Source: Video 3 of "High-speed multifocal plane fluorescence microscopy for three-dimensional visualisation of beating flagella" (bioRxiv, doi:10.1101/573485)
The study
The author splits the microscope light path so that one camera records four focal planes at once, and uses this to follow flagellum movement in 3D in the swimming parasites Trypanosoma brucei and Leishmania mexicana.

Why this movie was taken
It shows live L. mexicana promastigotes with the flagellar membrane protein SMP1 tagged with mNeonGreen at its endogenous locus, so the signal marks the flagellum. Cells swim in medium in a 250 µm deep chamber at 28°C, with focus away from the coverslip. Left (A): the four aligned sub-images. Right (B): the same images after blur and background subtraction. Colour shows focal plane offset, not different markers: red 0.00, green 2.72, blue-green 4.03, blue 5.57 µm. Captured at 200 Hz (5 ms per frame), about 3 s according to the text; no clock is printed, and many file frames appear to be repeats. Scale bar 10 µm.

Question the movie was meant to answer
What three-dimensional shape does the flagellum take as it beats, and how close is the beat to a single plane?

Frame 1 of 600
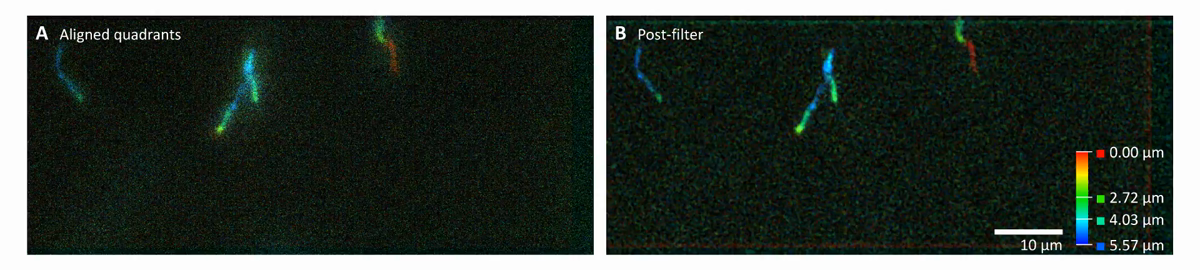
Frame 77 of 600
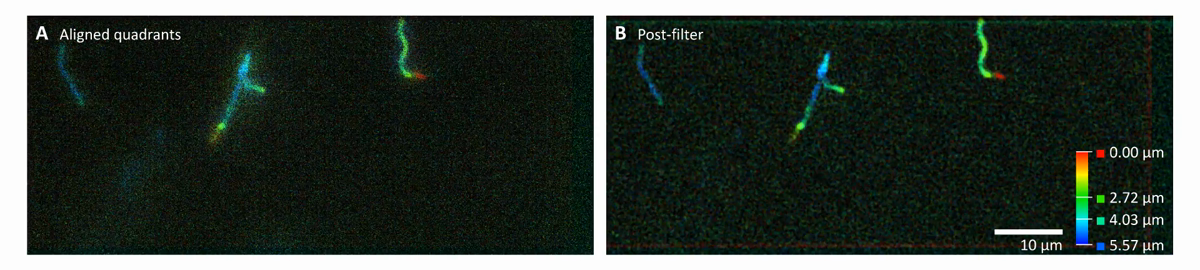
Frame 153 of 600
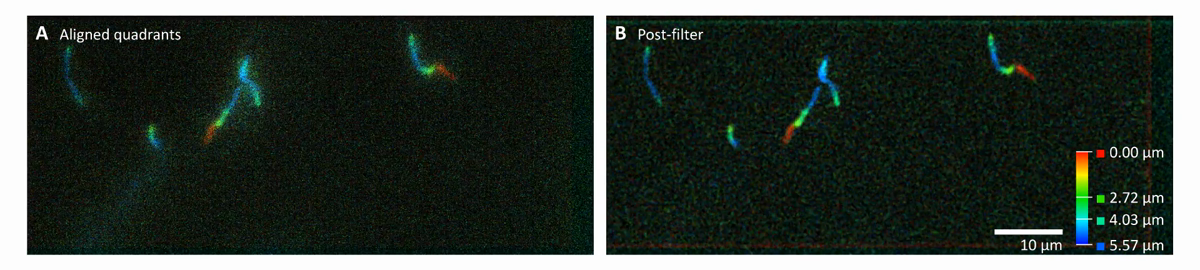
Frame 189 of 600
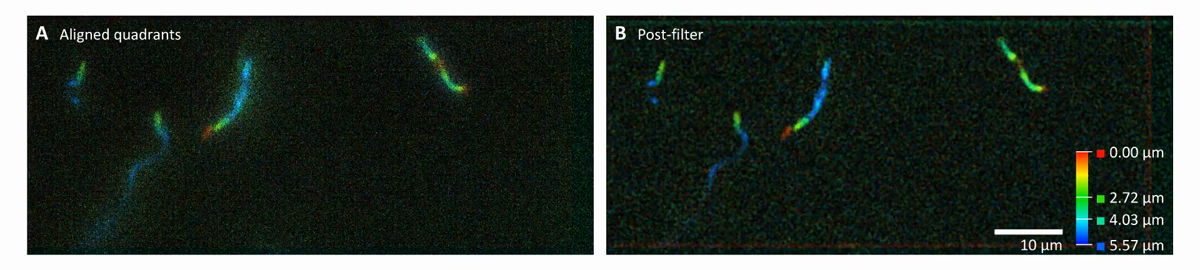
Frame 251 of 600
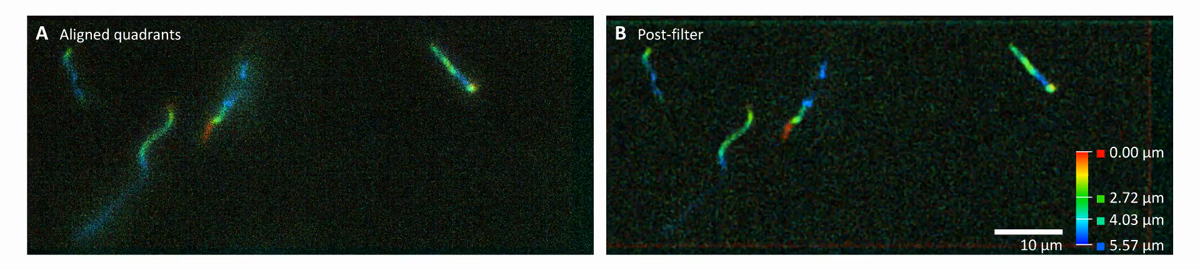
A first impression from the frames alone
The swimmer's heading curves toward its hooked side and reverses in projection after the beat plane passes edge-on. Frames: early distal hooks lie mostly on one side (18, 69, 120, 171). Over about frames 1-308 the flagellum axis swings slowly toward that side, by roughly 30 degrees by eye. After the edge-on view near 321-341, hooks lie on the opposite image side (391, 445, 496, 530). The heading then swings that way, by roughly 90 degrees by 565. The notes treat roll and heading separately. Inference: the beat is almost flat but stronger to one side. That bias is fixed in the cell, so it steers the cell, and roll carries the steering direction round. This would bend the path into a helix or arc without non-planar bending. Known work, cited in the summary, attributes helical swimming to body-shape asymmetry, so a bias in the wave itself would be an additional or alternative cause. The first roll phase also looks much slower than the roughly 130 degrees between 336 and 468, so roll may be uneven.

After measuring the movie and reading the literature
A lopsided flagellar wave may steer swimming Leishmania
In one swimming Leishmania cell, the flagellum beats around a standing bend and the cell turns toward the inside of that bend, reversing its turn in the image once as it rolls; a drag calculation for the second half shows that the bend could account for the turning speed, but the cell body was not seen.

Leishmania pulls itself along with a leading flagellum whose waves run from tip to base. The first reader noted that one cell turns toward the side where its tip hooks, and that the turn reverses in the image after the beat plane passes edge-on. What follows rests on 1 cell and 1 reversal. The body is not labelled, so cause cannot be proved.

I traced every frame. No frames repeat and the beat is about 19 Hz, so spaced stills are stroboscopic; I averaged whole beats. Without colour, the beat-averaged flagellum is bent 33-47 degrees to one side in frames 21-105, about zero at 336, and 42-49 degrees to the other image side in 399-504. The proximal flagellum turns toward the bend side in 22 of 24 blocks. The two exceptions surround edge-on: the turn reverses 0.1-0.2 s before it, not after. In rough 3D, hook and beat plane roll together in one direction, slowly and then about four times faster. Neighbours do not move with the cell.

Several measurements do not fit neatly. Early on, the path of the flagellum base curved the opposite way, partly while clipped by the image edge. A similar projected bend gave half the turning rate in the first half. The 3D turn direction missed the hook direction by 30-100 degrees there, and the 3D bend shrank near edge-on. Poor depth resolution may explain the last two, but that is not shown.

In frames 420-504 the beat lies nearly in the image and 8 of 8 beats share the same standing bend. A drag calculation with that wave and an assumed straight body predicted 106 deg/s; the flagellum turned at about 104. Without the standing bend it gave -6, and a bent body with a symmetric wave at most 26. So the bend is sufficient for this half. It is not shown to be the only cause, was not tested for the first half, and does not explain the roll.

A second swimmer had a weaker bend of 8-27 degrees and turned slightly that way, then held its heading although the bend remained: mixed support. The other movies are T. brucei.

The source shows this cell in Fig. 3C,D, calls the beat symmetrical and suggests within-beat plane changes for helical paths. Curved and helical swimming with roll were known. The nearest paper, PMC7595685, reports low static curvature in this beat. What is left as new is a single cell with a large standing bend whose turning matches it. Tracing many cells with a body label would decide.

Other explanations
(1) Body-shape asymmetry (PMC5308837, PMC8238501): body unseen, so not excluded; modelled body bends of 30-60 deg gave only 4 to -26 deg/s, though only a few planar shapes were tried. A good candidate for the roll, and for the slower, poorly matched first half. About 15-20% as main cause of turning. (2) Beat plane changing within a beat (source paper's suggestion): out-of-plane/in-plane SD ratio 0.22-0.39, inflated by poor z; not excluded, may cause roll and part of the early mismatch. About 10%. (3) Second harmonic: at most 5 deg; without it 106 -> 113 deg/s. Under 2%. (4) Flow or drift: neighbours do not follow. Under 3%. (5) Stroboscopic stills of a 10-frame beat: excluded by using all frames. (6) Colour/depth artefact: the bend sign change is in the colour-free trace.

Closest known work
Nearest: PMC7595685 (opened): separates static from dynamic curvature in this species; static curvature of the tip-to-base beat is 'low', 'very near straight', that of the base-to-tip beat is large with fixed polarity. It already notes that small beat asymmetries make sperm swim in circles or helices. Left as new: one cell with a 45-70 deg standing bend during the tip-to-base beat, with turn side and rate measured against it. 
PMC5308837 (opened): curved L. mexicana paths, 'asymmetries in propulsion or drag' assumed, 0.6 rad/s, no rotation seen (n=6). Here up to about 1.9 rad/s and about 170 deg roll in under 3 s. 
PMC8238501 (opened): meandering helices, 0.6 Hz beat-plane rotation, attributed to body shape; no flagellar shape. 
PMC6737910 (opened): published source. 
PMC6333917 (opened): single-sinusoid beat model. 
PMC11809349, PMC8387022, PMC4354980, PMC8249298 (abstracts only): asymmetric planar beat gives circles, rolling makes progressive 3D paths, in sperm.

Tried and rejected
Colour-based 3D turn direction as main test: disagrees with hook direction by 30-100 deg in the first half, possibly from z compression; kept as weak evidence. First segmentation caught the panel border, redone. Base path heading did not confirm the early turn. Chirality not claimed: sign of z unknown. r=0.97 not used as statistics (autocorrelation; also 0.93-0.98 at lags of one or two blocks). Left and dividing cells not traced for bend. Searches found no report of a standing bend steering tip-to-base swimming in Leishmania; the index holds only openly licensed titles and abstracts.

